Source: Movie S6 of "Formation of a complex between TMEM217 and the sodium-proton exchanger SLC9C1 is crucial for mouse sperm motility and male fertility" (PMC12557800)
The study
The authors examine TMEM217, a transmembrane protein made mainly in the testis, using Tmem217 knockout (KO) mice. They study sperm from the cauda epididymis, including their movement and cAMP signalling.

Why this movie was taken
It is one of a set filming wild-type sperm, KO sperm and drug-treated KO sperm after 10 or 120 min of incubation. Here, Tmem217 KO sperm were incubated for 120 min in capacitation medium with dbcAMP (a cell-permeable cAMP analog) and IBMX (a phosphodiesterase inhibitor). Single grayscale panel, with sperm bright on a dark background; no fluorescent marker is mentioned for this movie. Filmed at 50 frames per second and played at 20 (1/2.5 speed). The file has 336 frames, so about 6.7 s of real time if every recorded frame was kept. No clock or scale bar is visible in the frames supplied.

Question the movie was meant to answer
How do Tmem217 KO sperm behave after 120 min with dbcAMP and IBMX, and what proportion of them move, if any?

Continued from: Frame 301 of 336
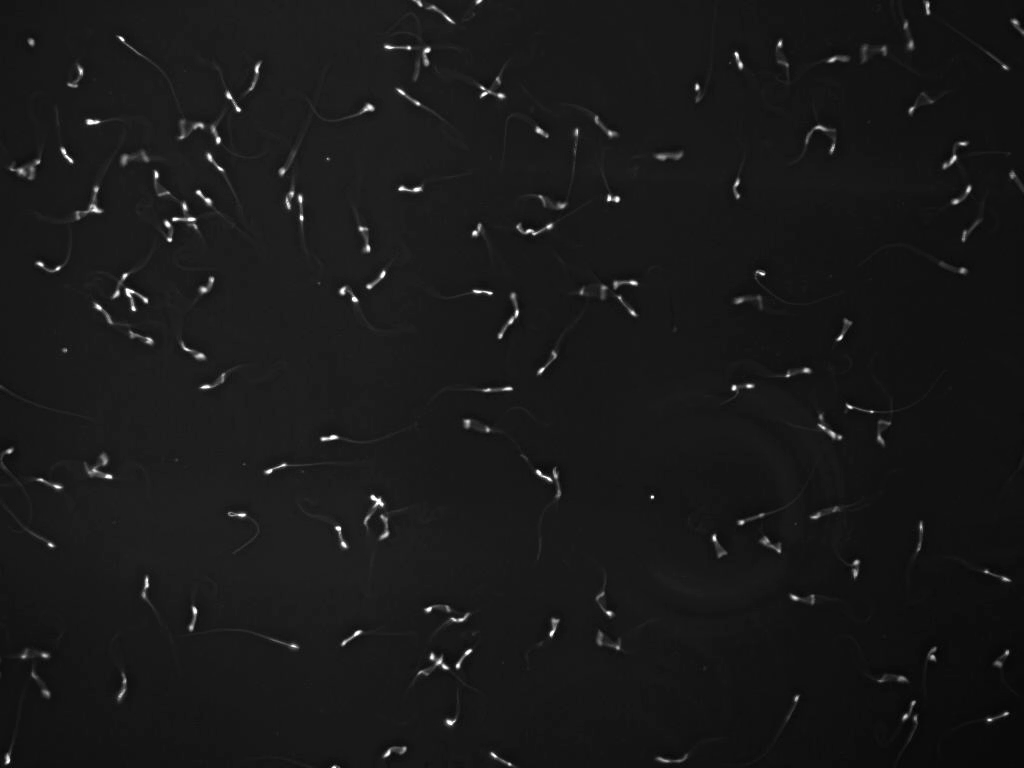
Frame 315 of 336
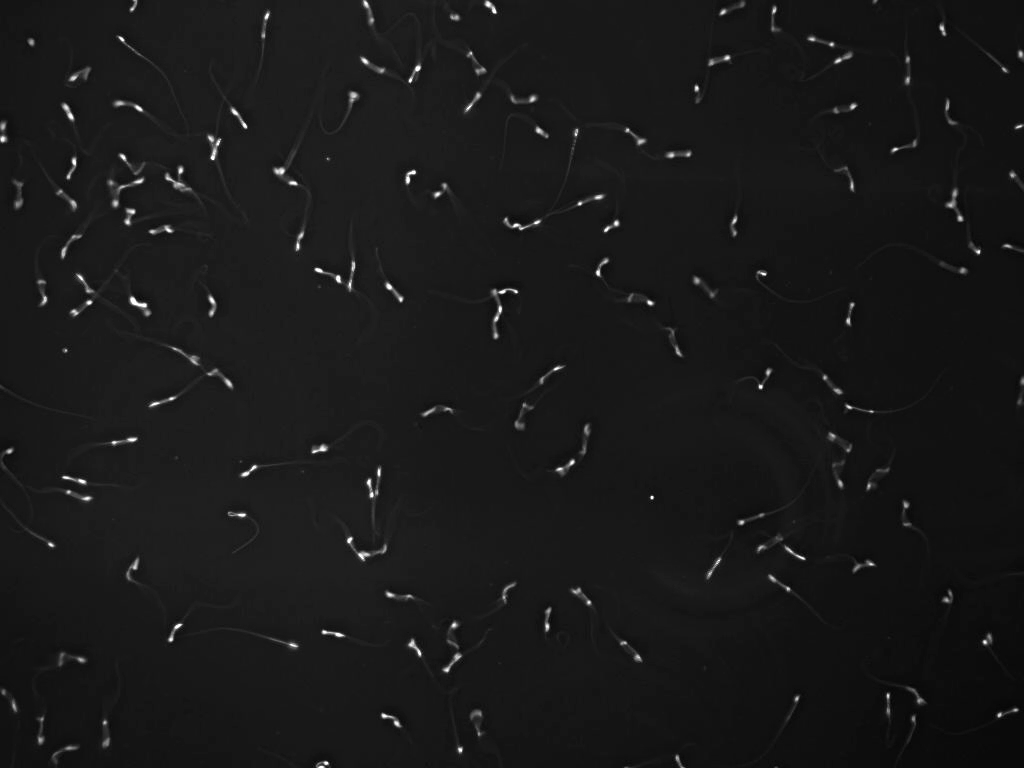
The KO sperm can probably change how strongly they beat, or in which plane, within a fraction of a second. The upper of the two creeping cells left of centre, almost straight before, now carries a clear arch along its tail after 0.28 s, though it has advanced only slightly. Its axoneme can therefore bend visibly; either the cell rolled so that an edge-on beat came into view, or the amplitude rose, perhaps with calcium or ATP supply.

At the far left, a hooked sperm straightens while swinging its heading by roughly a right angle and moving forward, again fitting a temporary imbalance between opposing dyneins. Below it, two crossed sperm swim apart in opposite directions, and most heads of the bunch above spread out, so their contact was reversible; the forked pair among them stays joined.

A swimmer pulls away from a fixed, straight-tailed sperm without shifting it. The hooked-tail and other fixed cells do not recover, so the estimated motile majority stands.

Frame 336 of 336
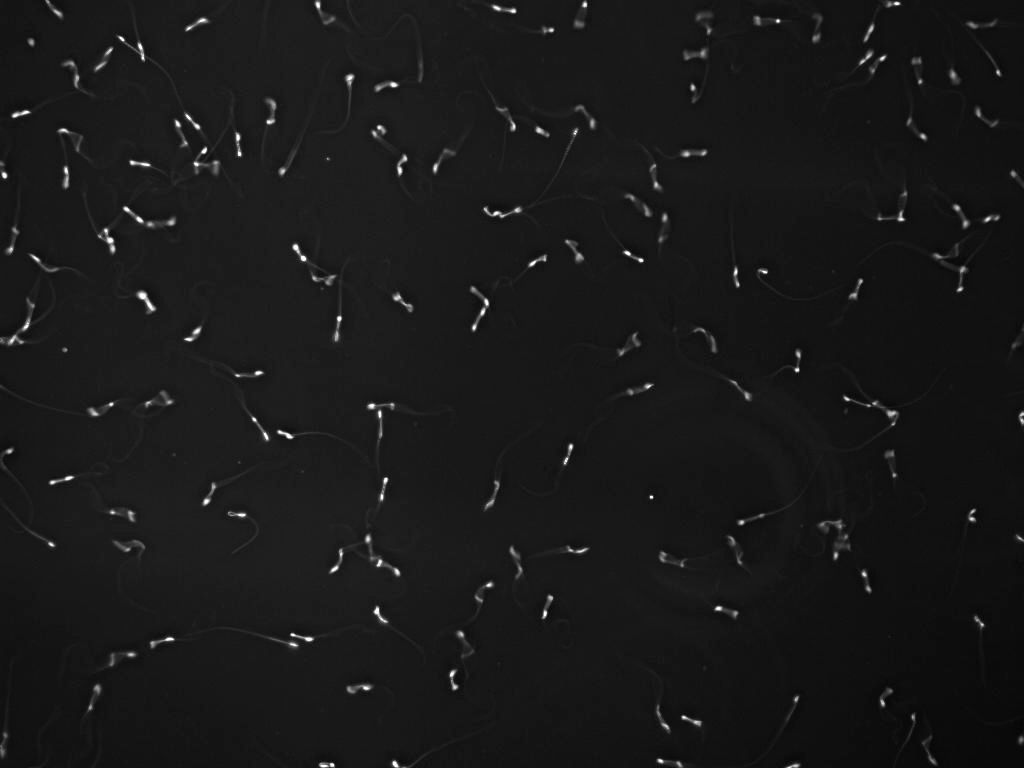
The KO sperm are still swimming strongly as the recording ends, so their axonemes have kept beating for all of the nearly 7 s without TMEM217. Over this last 0.42 s, two sperm left of centre meet head-on, overlap and pass without sticking. Just beside them, two others in line both advance, then diverge as the follower swings its head aside.

The forked pair at the left opens and closes its two heads once more while staying joined. It has crept along at only about a tenth of a typical swimmer's speed for several seconds, so it is neither a blurred single head nor fixed to the glass. It is probably two sperm held together along their tails, or one malformed two-headed cell. A swimmer reaches a fixed, straight-tailed sperm without shifting it, and the hooked-tail and other fixed cells never recovered.

By rough estimate, four-fifths or somewhat more move, at varied strengths and without uniform hyperactivation. The motor downstream of cAMP evidently works. In the companion movies of untreated KO sperm nearly every cell lies still, which fits a fault in cAMP supply.

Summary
Mouse sperm swim when axonemal dyneins on opposing sides take turns sliding microtubules. Normally, bicarbonate-stimulated soluble adenylyl cyclase makes cAMP, which activates PKA and drives beating. Here dbcAMP, with IBMX slowing breakdown, probably supplies that signal to Tmem217 KO cells.

Most of the KO sperm were already swimming at the first comparison (0 to 0.4 s) and still were at 6.7 s, with no visible fading. Their flagella bent both ways at roughly 3 to 7 Hz, showing that dynein switching works and ATP supply lasts without TMEM217. If the tails are about 120 µm long, a typical mover followed a path at about 75 µm/s and the fastest reached perhaps 150 to 200 µm/s (around 3 s). Others crept, turned, or curled deeply in place (around 5 s). Such curling fits CatSper-driven hyperactivation, but sticking to glass could look similar. Crossing cells usually separated. A minority, including the folded cell, never swam.

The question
After 120 min with dbcAMP and IBMX, most KO sperm move vigorously but unevenly: progressive swimming predominates, with some turning or low-progress beating. Frames 1 and 21 establish motility, and frames 83, 167, 248 and 336 show that it persists. About 18 of roughly 110 to 120 visible sperm never swim, so I estimate that about 80 to 85% are motile. The proportion is approximate, because cells overlap, enter and leave, and slow or pivoting cells are hard to classify.

The companion movies supply the comparison. In untreated KO sperm at 10 and 120 min, essentially every cell stays in place over half a second, with a few twitching. With the drugs for only 10 min, about four-fifths still stay in place. The few wild-type sperm in their 120 min field nearly all swim. The drugs therefore restore movement, and more cells move in the 120 min field. Sperm lacking soluble adenylyl cyclase are likewise revived by a cAMP analog plus IBMX (PMC11855772). These are single fields, and none measures cAMP or hyperactivation.

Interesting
1. Some immotile sperm are moved by others. The hooked-tail cell swivels by roughly 25° as a neighbour's midpiece sweeps its head (frames 52 to 67), a straight-tailed cell at lower left is dragged by a loosening bunch (frames 117 to 167), and a curved one near the right edge slides (frames 100 to 167). At upper centre, another keeps its head in place while its tail gradually swings through a little over a right angle (frames 1 to 336). The straight-tailed cell right of centre never moves, so only some are firmly attached. Confidence: high for the movement, moderate that it is passive. Test: viability dye and non-stick chambers.

2. Thrust differs under one treatment, with creeping and fast cells side by side (frames 67 to 301). PKA activity, ATP or beat plane may vary. Confidence: moderate. Test: 3D flagellar tracking with single-cell calcium or PKA reporters, against treated wild type.

3. Two associations last. A forked pair at the left stays joined while both heads beat, creeping at about 12 µm/s (frames 96 to 336); it is either two sperm held along their tails or one two-headed cell. Three other sperm advanced together for about 2 s (frames 167 to 265), suggesting flow coupling or weak tail contact. Confidence: high for the fork persisting, low to moderate for the causes. Test: higher magnification, and vary sperm density and viscosity.

